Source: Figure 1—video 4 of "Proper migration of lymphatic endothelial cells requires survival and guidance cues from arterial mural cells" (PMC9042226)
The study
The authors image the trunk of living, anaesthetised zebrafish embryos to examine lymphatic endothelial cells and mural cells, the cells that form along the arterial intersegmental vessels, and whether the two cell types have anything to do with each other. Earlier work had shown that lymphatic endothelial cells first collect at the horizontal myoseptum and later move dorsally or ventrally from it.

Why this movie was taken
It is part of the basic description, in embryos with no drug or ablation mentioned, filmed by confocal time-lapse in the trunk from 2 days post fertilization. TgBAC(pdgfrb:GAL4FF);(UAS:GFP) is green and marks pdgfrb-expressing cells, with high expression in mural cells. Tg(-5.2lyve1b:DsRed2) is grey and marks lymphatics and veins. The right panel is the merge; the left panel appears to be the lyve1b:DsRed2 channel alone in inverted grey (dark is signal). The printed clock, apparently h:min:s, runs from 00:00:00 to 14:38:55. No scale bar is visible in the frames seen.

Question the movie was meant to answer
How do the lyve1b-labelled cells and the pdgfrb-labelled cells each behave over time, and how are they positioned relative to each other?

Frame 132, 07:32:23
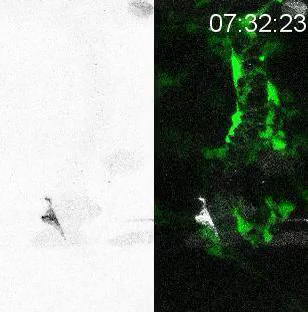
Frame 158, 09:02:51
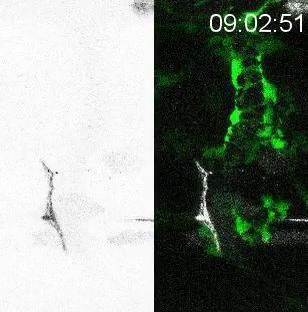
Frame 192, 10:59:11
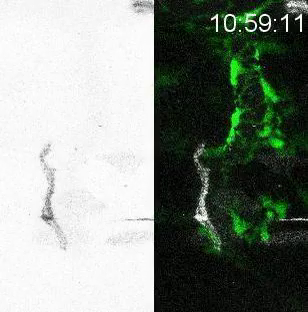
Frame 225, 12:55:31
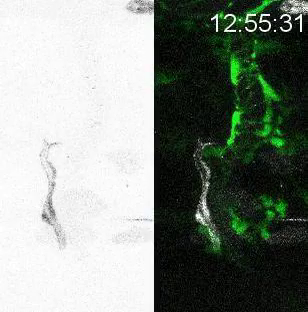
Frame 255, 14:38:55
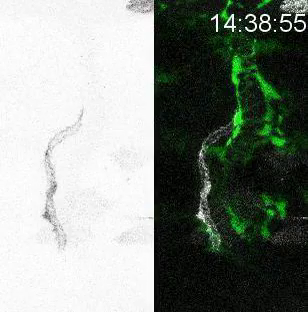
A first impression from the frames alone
The LEC's brief touch is on the mural cell's thin ventral tail, while its lasting association is higher, near the mural cell body, and then slides dorsally. Seen: at 11:37 the LEC tip arches onto the tapered ventral part of the mural cell, and it is gone by 12:03. From about 13:47 the tip overlaps the same cell nearer its bright body, and by 14:38 it has bent dorsally along it. Known: mural cells can supply guidance or survival signals to endothelium. Inference: hold or release may depend on which part of the mural cell is met, for example a local difference in adhesion, matrix or secreted cue. This is more specific than general attraction to the column. It rests on one cell, a projection and two encounters, and the LEC may simply have matured between them.

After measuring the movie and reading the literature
Lymphatic tip touches, withdraws, returns slightly higher
A growing lymphatic cell briefly reached a support cell on a neighbouring artery, pulled back, then returned about two hours later a few micrometres higher and climbed along it, but one cell seen twice cannot show that the place touched decides whether it stays.

The tests that a contact-site rule needs (depth in the original stacks, and dwell time over many encounters) cannot be run here. What exists is one lymphatic cell meeting one mural cell twice: one release, one hold.

The sequence is real in projection. At 11:25-11:38 a thin process reaches the edge of the mural cell's tapered lower part; one time point later it is 14 pixels away, then 20. From 13:34 the tip is back within about a pixel for all six remaining time points, until the movie ends. It rests on the neck for three, then lies along the body from 14:13. It does climb.

The contrast of place is overstated. The landings differ by about 6 pixels, an estimated 3-4 micrometres, both below the cell body. At the start of the lasting visit the tail band carries as much DsRed (3.1-4.7) as in the brief touch (3.7-5.7), and the body carries none above background. The hold began before the body was reached.

I therefore favour ordinary probing followed by a later approach that holds. Five withdrawals occur without this contact, although the four measured on the dorsal edge are smaller (6-11 pixels) than the one after the touch. The distal process already carried more signal on its second approach before contact (211-222, against 137-151), so that gain was not caused by the second contact. Against a simple maturation story, the shaft did not brighten and the width just behind the tip was no greater at 13:21-13:34. Cause remains untested, and priming by the first contact is possible.

Other movies give no support: 0 of 5. One tip advances smoothly; one beside mural cells, in a control-ablation embryo, retreats and re-extends; one turns dorsally in a movie labelled as having no mural interaction. Two were only sampled by eye.

The first touch barely overlaps the green edge. In Fig. 1E, apparently made from more planes, it lies near the ventral notochord border. Whether it was physical contact is unknown. The artery is unlabelled; the paper's artery ablation shows lymphatic cells still moving, most more slowly than controls.

The paper already displays this event: Fig. 1E shows touch, withdrawal, return and dorsal bend at 68.6, 69, 71 and 71.9 hpf, and the text describes protrusions extended and regressed towards mural cells. The nearest other paper opened, on mouse aortic sprouts, favours diffusible signals over stable contact. Only the contact-site remark is left, and it is untested.

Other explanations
1. Contact site decides hold or release: about 6%. For: order and positions fit. Against: landings 3-4 um apart; tail signal is as high at the start of the lasting visit as in the brief one; the hold starts three time points before the body is reached; 1 hold and 1 release only. In 1 control-ablation movie a tip alongside mural cells retreats (y 51 to 62) and re-extends (47), though that embryo was laser-treated. 2. Projection only, tip at another depth: about 35% for the first touch, 15% for the second; compatible with the best explanation, not additive. The movie appears to use fewer planes than Fig. 1E. Stacks are not available. 3. The first process follows the ventral notochord border: about 10%; it lies near it in Fig. 1E, no marker tests it. 4. Artery or diffuse cue: not separable here, artery unlabelled. The paper's artery ablation shows LECs still moving, n=4, most slower than the controls in the plot, so it does not exclude an arterial contribution. 5. First contact primes the second approach: cannot be excluded with one pair. 6. Dim process merely invisible between visits: under 10%, as the retreat passes through intermediate lengths.

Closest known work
PMC9042226 (source, opened): same sequence in Fig. 1E and the same extend-and-regress description; it does not say where on the mural cell contact occurs. PMC6770602 (opened by passages): live pericyte-endothelium imaging in mouse aortic sprouts, reports uncorrelated migration and proposes paracrine signals rather than stable direct contact; different tissue and vessel type. PMC7934951 (not opened): endothelial filopodia as active sensing. What is left as new: only the remark on contact site, which is untested. Five searches (titles and abstracts) found no dwell-by-site analysis.

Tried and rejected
My first claim that the second process was wider used fixed columns partly beyond the tip at tp61-62; remeasured behind the tip, the width difference is mixed and the shaft is unchanged, so only a heavier distal signal is kept (a check was the same script failing). An automatic top-of-mask track was useless before 7:45, so a stricter one was used. Automatic tracks for fig1-video5 and 6 jumped, so they were judged by eye. Drift: none tp53-55, about 1 px to tp64. A sixth movie was refused. Tests that the site claim needs and that could not be run: depth gap in stacks, many encounters scored for site and dwell, cue or matrix reporters.

